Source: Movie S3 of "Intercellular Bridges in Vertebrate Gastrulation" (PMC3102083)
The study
The authors label the membranes of scattered cells in living zebrafish embryos and use confocal microscopy to examine cell shapes and boundaries during and after gastrulation, with a focus on the epiblast.

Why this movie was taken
It follows labelled cells at a later period than the other movies, from 90% epiboly (late gastrulation) to the 10-somite stage. The embryo is wild-type AB, injected for Tol2-mediated mosaic expression of mDendra2, a membrane-anchored (Lyn) Dendra2. Green is mDendra2 in its unconverted form; only a subset of cells express it, so dark areas can also contain cells. There is no nuclear marker. Single panel: a 3D rendering of a confocal stack inside a box with a grid; the exact region and orientation are not stated. There are 20 frames; the printed clock runs from 0 to about 3 h 53 min (roughly 12 min per frame if evenly spaced). Scale bar 50 µm.

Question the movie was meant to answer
What do the labelled cells and their membranes, including any extensions, look like over this period, and what changes or stays the same?

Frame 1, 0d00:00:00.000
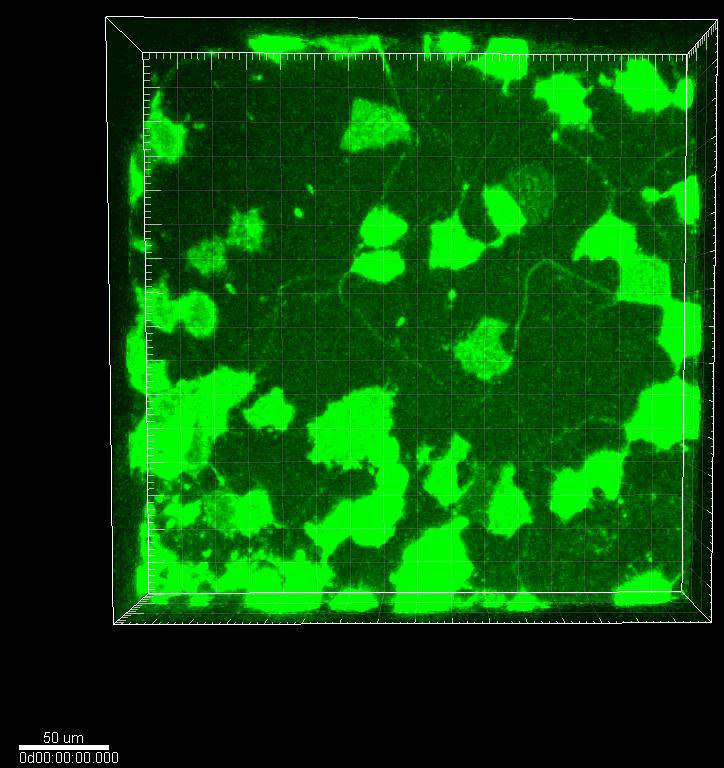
At late gastrulation the zebrafish embryo is a stack of sheets over the yolk. A thin, flat enveloping layer (EVL) covers the epiblast, the future ectoderm, and internalized mesendoderm lies beneath it. The deep cells converge toward the dorsal midline and intercalate, lengthening the axis, while the epiblast stays cohesive as neural plate and epidermis are specified. Lyn-anchored mDendra2 lines the plasma membrane of scattered cells, so their outlines and fine processes stand out against unlabelled neighbours. The movie asks whether those shapes and extensions persist or are remodelled into early somitogenesis.

At 90% epiboly, the labelled cells are mostly compact and polygonal, about 25–35 µm across, and meet unlabelled neighbours along straight or scalloped edges, as expected of packed tissue. They look filled because strong membrane signal saturates the rendering, which also merges neighbours into large patches. Two cells face each other across a narrow gap, possibly recent sisters. Short spikes and a few slender processes project from some cells. Faint threads tens of micrometres long also cross the tissue. The strongest, about 95 µm, curves from the margin of a central cell to a labelled cell near the volume's edge, and others also end at labelled cells. That favours very long membrane extensions or links between cells over borders of large EVL cells, which should form closed polygons. Small isolated spots may be membrane fragments or process tips.

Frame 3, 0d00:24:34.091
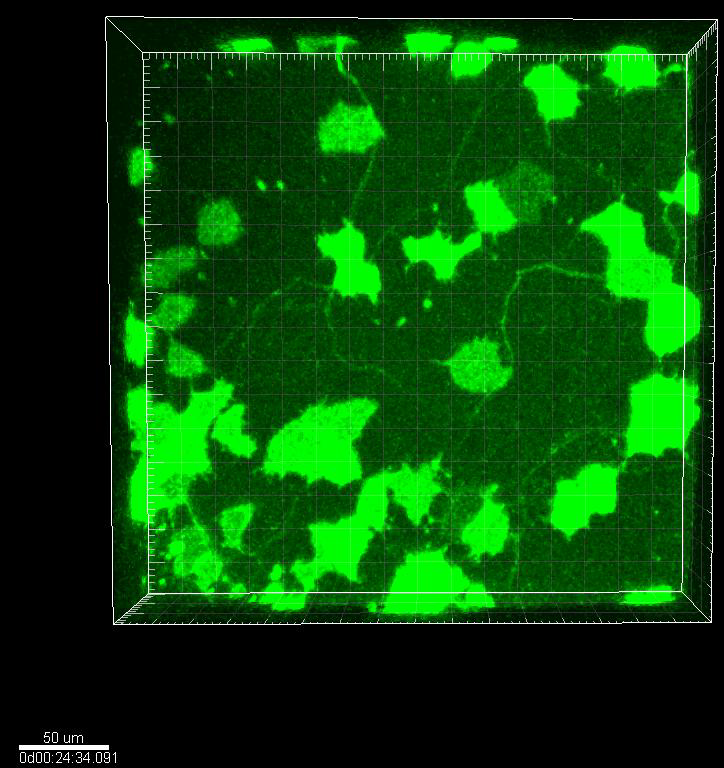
The deep cells are rearranging while the tissue stays cohesive, as convergence and intercalation would require. Labelled cells drift mostly the same way, some by about 20 µm and others much less, so neighbours shift relative to one another. A broad labelled patch loses its narrow link to the cells below within 12 min, and those cells then meet a different labelled neighbour.

The facing pair closes its straight gap by 12 min, then shifts obliquely and becomes jagged-edged, as sisters re-adhering and spreading after mitosis would, though the division itself was not seen. Elsewhere a rounded cell is replaced by two smaller adjacent ones, probably a division. Short spikes come and go, suggesting continual actin-driven probing.

The long threads travel with the labelled cells. The strongest keeps one end at the central cell's margin as that cell moves about 10 µm, and bends rather than letting go. Another joins the facing pair to the cell above, and still does after the pair has moved about 19 µm and its partner about 13 µm. Borders in an overlying EVL would not follow individual deep cells, so these are probably slack membrane links between cells; whether their interiors connect cannot be seen.

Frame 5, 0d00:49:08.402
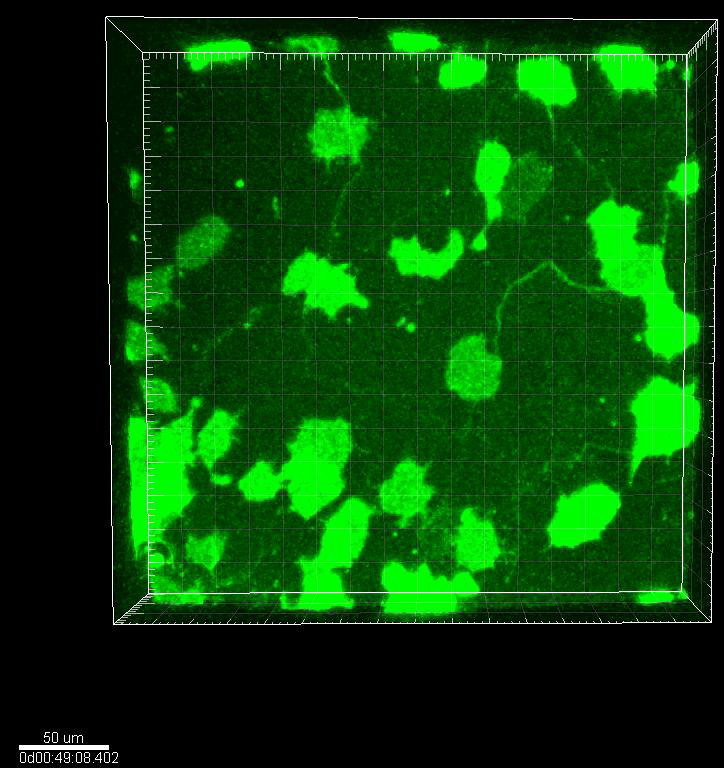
The deep tissue keeps shearing as its cells exchange neighbours. Cells at one side move about 15–25 µm in the same direction, while those at the opposite side shift only a few micrometres. This fits continued convergence and intercalation, though some whole-embryo rotation is possible.

The broad patch resolves into several cells: a lobe emerges by 37 min and is a compact cell joined by thin bridges at 49 min. Its neighbours probably wedge between them, although late division is possible. The former facing pair stays together, rotating into one spiky cluster.

The upper central cell draws apart from the spiky neighbour it touched through a short arm at 24 min. By 37 min only a small blob on fine strands spans the gap, and by 49 min the upper cell carries a bulb-tipped process about 20–25 µm long where that contact had been. The process is therefore probably a remnant of the link between the two cells, perhaps a stretched cytokinetic bridge, rather than a new outgrowth. The neighbour meanwhile becomes crescent-shaped, perhaps moulded around an unlabelled cell.

The strongest long thread sharpens its bend but stays attached to its cell, as slack membrane would when its ends shift. The thread above the spiky cluster also persists, while two below it fade.

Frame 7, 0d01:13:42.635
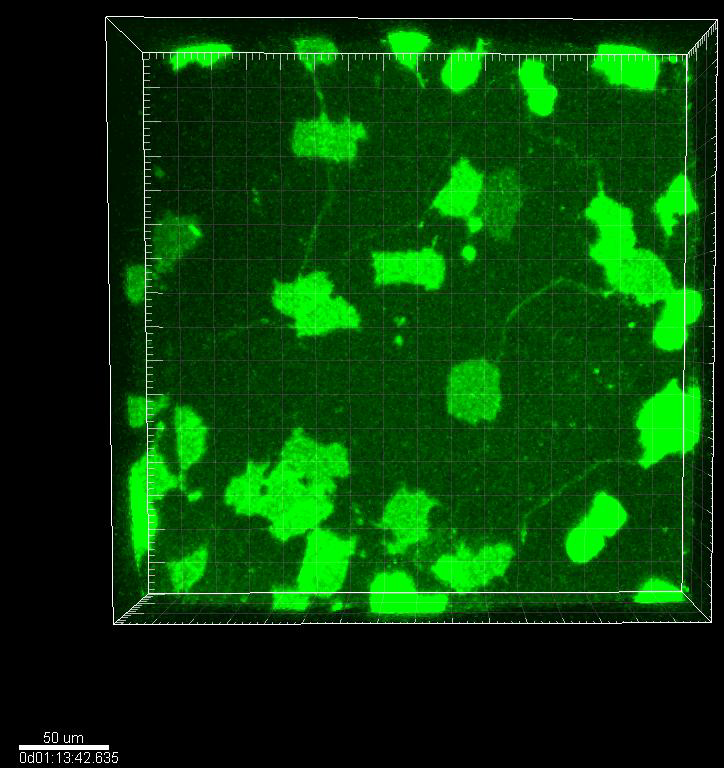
Several deep cells are probably dividing, so proliferation now accompanies the rearrangement. Two well-separated cells, broad and irregular at 61 min, are smooth, narrow and two-lobed by 74 min, and a third at the side takes a similar shape. Loss of spikes with a waist fits mitotic rounding and cytokinesis, though without a nuclear marker squeezing by neighbours remains possible.

Elsewhere, contacts reform. The compact cell beside the broad patch widens its thin bridges until only small gaps remain, so my wedging idea weakens and sisters spreading back together after division becomes more likely. The crescent cell's arm breaks into pieces by 61 min, then the cell fills out into a block, so its indentation was temporary.

The bulb below the upper central cell persists. It rounds up, a second swelling sits between it and the cell, and the strand joining them thins almost out of sight, as a membrane tube does when its contents gather into beads. The strongest long thread straightens and its lower part dims, yet it still leads to the central cell. The thread from the upper cell to the spiky cluster also remains, so long links outlast several rounds of change in the shapes of the cells they join.

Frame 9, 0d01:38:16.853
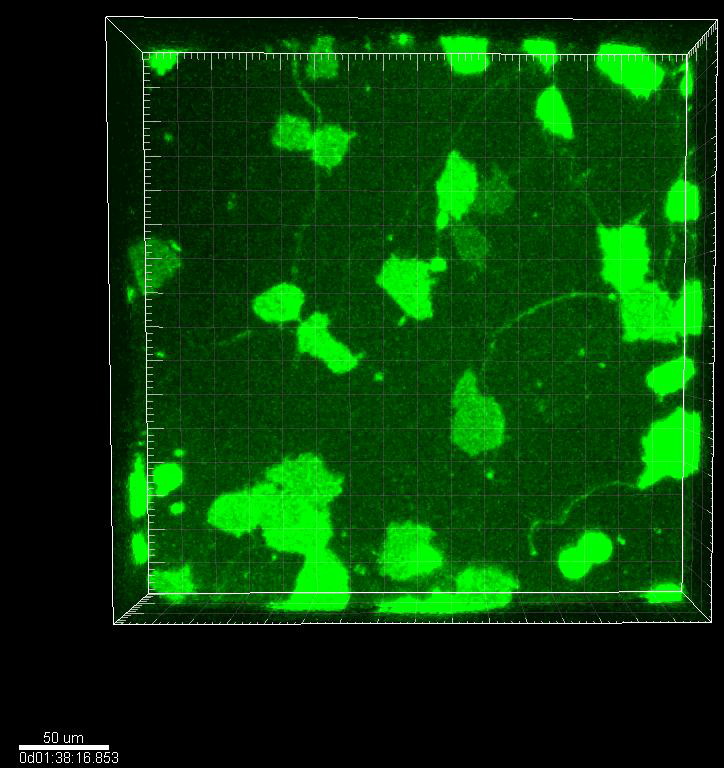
Several epiblast or other deep cells are dividing, and a long thread survives one of these divisions. The broad, spiky cell above the cluster contracts and brightens by 86 min, then becomes two smaller cells by 98 min. Its thread to the cluster stays in place while it rounds up, and then runs from only one of the daughters, as an inherited link would.

A dim neighbour of the upper central cell is already two cells by 86 min. Two of the earlier two-lobed cells have likewise separated, supporting division over squeezing. One of these pairs is now nearly 40 µm apart centre to centre, probably with unlabelled cells intercalated between. The third keeps its smooth figure-of-eight shape, so its separation is slower or stalled. The spiky cluster resolves into a rounded cell and an elongated cell meeting at a narrow point, while gaps in the broad patch mostly close.

Another thread stays attached to the corner of a large labelled cell as that cell shifts, and becomes wavy with a hooked, free-looking end. The threads behave as flexible membrane linked to cells, perhaps intercellular bridges stretched between separated sisters, though their origin was not seen.

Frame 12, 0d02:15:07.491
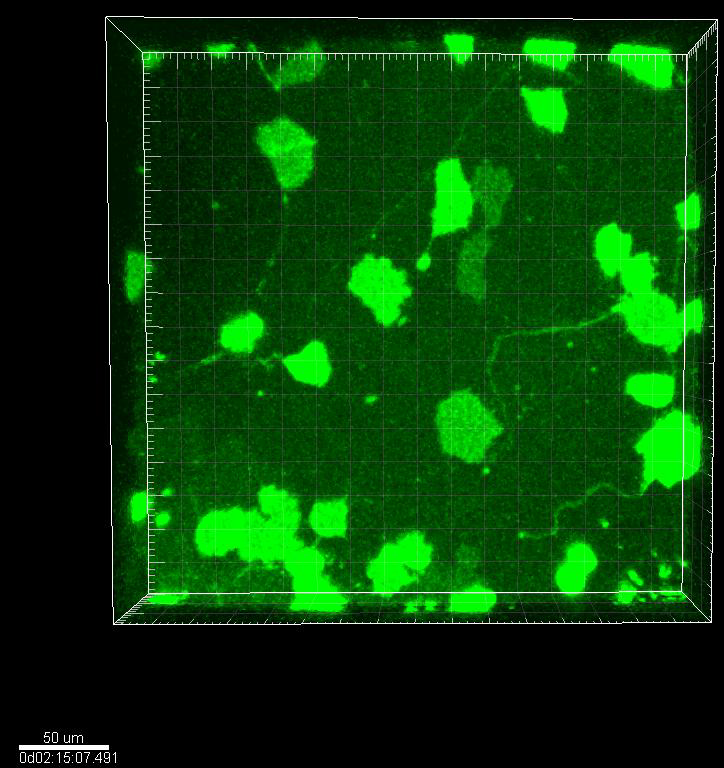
Daughter cells in the epiblast or other deep layers are now following different paths after division. The dim pair near the margin slides back together into one patch by 135 min, and another dim pair spreads toward renewed contact, whereas the rounded and elongated cells of the former cluster pull apart with only thin, branched strands near the gap. The figure-of-eight pair turns but stays joined, so its sisters probably adhere stably.

New divisions are probable. A large cell at one side narrows by 123 min and is two cells by 135 min; a spiky cell contracts, smooths, then develops a cleft. The broad patch releases a compact cell at 123 min, through intercalation or division.

The two strongest long threads, roughly 80–130 µm, stay anchored to labelled cells as these move and change shape, and one straightens and then kinks, as a flexible tether would. The thread inherited by one of the marginal dim sisters fares differently: it thins into a row of beads on its way to the rounded cell, and may be breaking up. The bulb first seen at 37–49 min still hangs on a thin stalk close to the spiky neighbour, so this short link also persists.

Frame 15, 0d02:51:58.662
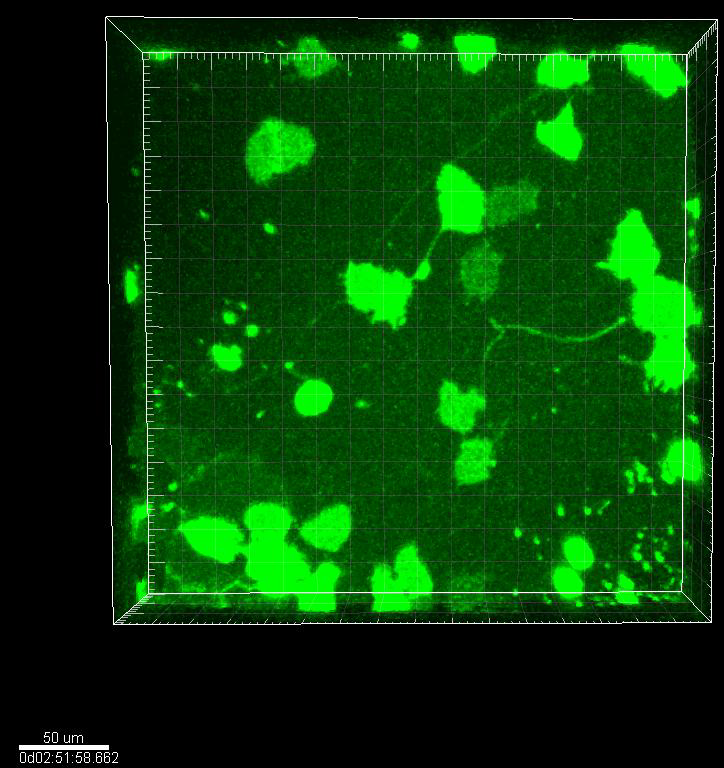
Cell loss now appears alongside proliferation. The rounded cell of the former cluster breaks into a shrunken body and round fragments by 147 min and does not recover, which fits apoptosis better than division. Its elongated partner rounds up, keeps a thin bulb-tipped strand and stays spherical through 172 min, so it may be arrested in mitosis or dying. Fragments also multiply near the volume's edge, where a large spiky cell rounds, sheds pieces and shrinks; death there now looks likelier than clipping, though photodamage could contribute.

Division continues: a broad central cell contracts, becomes spiky, then is two cells by 172 min. The figure-of-eight sisters become two rounded cells with a narrow gap, so my stable-adhesion reading was wrong. The dimmest pair, beside the upper central cell, also separates again.

The thread carried by that large spiky cell is replaced by scattered puncta within 12 min, just as the cell begins to round and shrink, so the link probably fragments with its dying cell. The main thread instead survives division at one end. It bows, throws out a small spur at its sharpest bend, and continues faintly from there to the upper of the two new central cells, so one daughter keeps the link. The bulb-tipped strand, about 25–30 µm long, now touches the neighbouring spiky cell; whether they are connected is unresolved.

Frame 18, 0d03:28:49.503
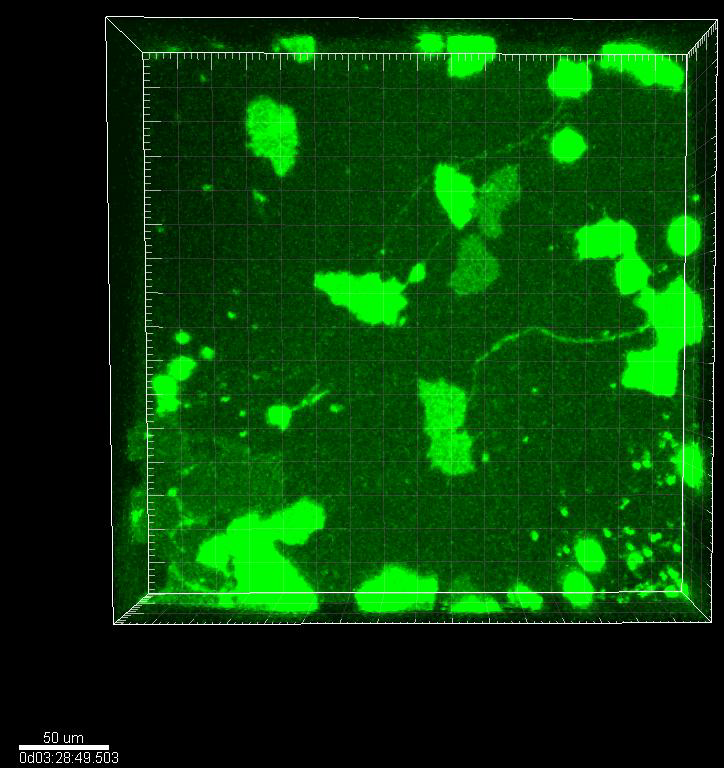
A spherical cell is pulled out into a membrane tether that does not last. The smooth cell I suspected of mitotic arrest or dying becomes, by 184 min, two unequal bodies about 55–60 µm apart, joined by a thick branched strand. The strand beads and breaks by 197 min, leaving a small remnant with a short tail by 209 min. This speed fits a cell torn apart or a cytokinetic bridge overstretched; shrinkage and puncta favour death. A tether that fails within about 12 min need not share its origin with the long threads that persist for hours.

The main long thread, still about 105–110 µm, smooths its kinks by 184 min and remains attached to the upper central daughter and to the labelled cells at the volume's edge. The bulb stays near its spiky neighbour while the strand above thins.

Division probably continues: the large marginal cell becomes two lobes, and a pointed cell rounds up by 209 min. The sisters of the broad central cell, a few micrometres apart until 197 min, are pressed into one column by 209 min, and the gaps in the large cluster close, so adhesion is repeatedly remade as cells move and divide.

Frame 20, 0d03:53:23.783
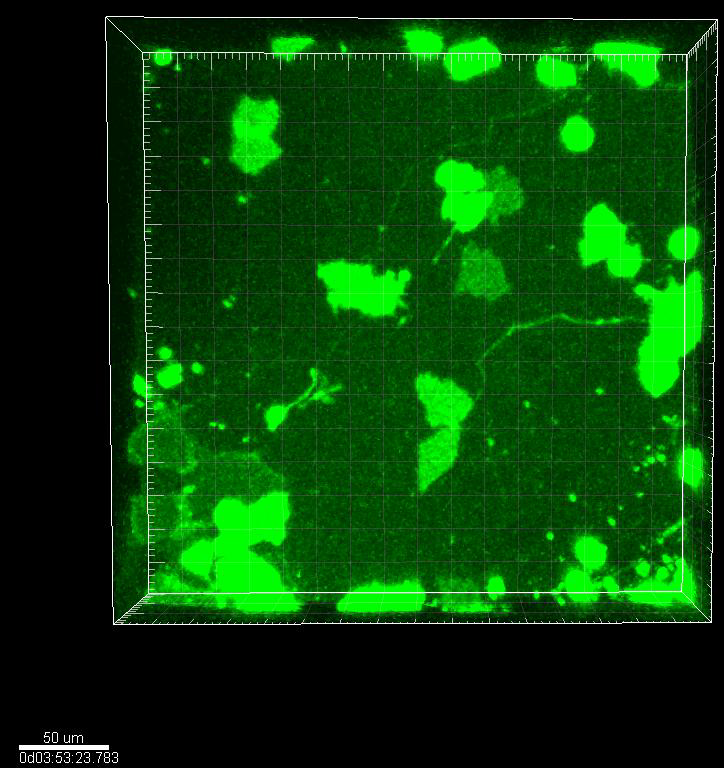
Division, contact remodelling and cell loss continue to the end, around the 10-somite stage. The upper central cell is two rounded cells by 221 min, and these press back together by 233 min, the clearest case of sisters separating and re-adhering. The marginal dim patch looks two-lobed again, but it did not round up first and holds the two sisters that rejoined earlier, so it shows their contact changing rather than a new division. The central sisters are now two angular cells meeting at a narrow point.

The small remnant's tail lengthens slightly to about 28 µm and forks into several branches, so my death reading looks weaker: it may be a living, protrusive cell, though a dragged fragment is possible. The bulb comes to lie against the spiky cell, while a roughly 20 µm strand projects from the new pair toward it, as if their link had broken.

The main long thread kinks but persists between the same cells. A fainter, bead-bearing thread still passes beside the upper central pair, so it is not the only survivor. Elsewhere, faint polygons 40–50 µm wide are probably EVL cells, and their closed, broad outlines contrast with these isolated threads. Marginal bodies shrink and debris remains, fitting continued apoptosis.

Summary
Deep cells, probably mostly epiblast, form a cohesive sheet that keeps its contacts while its cells move, divide and are lost. From 0 to 49 min, labelled cells drift together at different speeds and change neighbours, consistent with convergence and intercalation. From about 74 min, cells smooth, round up and split. Some daughters stay close, some rejoin, and others move tens of micrometres apart. Short spikes are remodelled within one 12 min interval, probably by actin-driven probing.

Several long membrane threads behave differently. They end on labelled cells from the first frame and travel with them, bending and kinking, so they are links or extensions of cells rather than EVL borders. The clearest is present at 0 min and still joins the same two regions at 233 min, after the cell at one end has divided by 172 min and one daughter has kept it. A second stays attached while its upper cell rounds up and divides at 86–98 min, then beads and is lost soon after 135 min. A third breaks into puncta between 135 and 147 min as its own cell begins to shrink. From 147 min, shrunken bodies and fragments suggest that some cells die, while divisions probably continue to the end, around the 10-somite stage.

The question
The movie answers partly. It shows clearly that compact, polygonal cells repeatedly become spiky, round or two-lobed, and that most short extensions are brief. It also shows that a thin thread, roughly 85–125 µm long, can last the whole 3 h 53 min; the 0, 49, 98, 172 and 233 min frames show it best. Long-lived connections therefore probably persist from late gastrulation into somitogenesis, although others break up on the way. Incomplete cytokinesis is a likely origin: in a companion movie of this study, two late-blastula cells stay joined after division by a bridge that thins into such a thread as they separate. The threads here predate the movie, so their own origin was not seen. Membrane label alone cannot show shared cytoplasm, and saturated rendering hides the attachment points. Mosaic labelling leaves the number of such threads unknown.

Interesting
1. The main thread joins two cells of similar intermediate mDendra2 brightness at 0 min, and survives division at one end, as a second thread does at 86–98 min. The joined cells may be sisters that kept a bridge, which one daughter inherited; another companion movie shows a dividing cell pass its bridge to one daughter. Moderate confidence. Test by tracking lineage from earlier with a nuclear marker, and by photoconverting cytosolic Dendra2 in one cell to look for transfer.

2. The upper central cell and its spiky neighbour touch through a short arm at 0–24 min. As they part, the arm becomes a blob at 37 min and a bulb on a strand at 49 min, and the bulb stays between them in the following frames through 221 min. By 233 min it lies against the neighbour and a free strand projects from the upper cell's daughters. The bulb could be a midbody and the change late abscission. Low to moderate confidence, because the strand is sometimes too thin to see and the original division was not recorded. Test with midbody and microtubule markers and faster imaging.

3. A spherical cell is drawn into a strand by 184 min, which breaks by 197 min and leaves a small, branched remnant at 233 min. It could be failed division, tearing or death. Low confidence. Test with nuclear and caspase reporters, and lower light to check for photodamage.

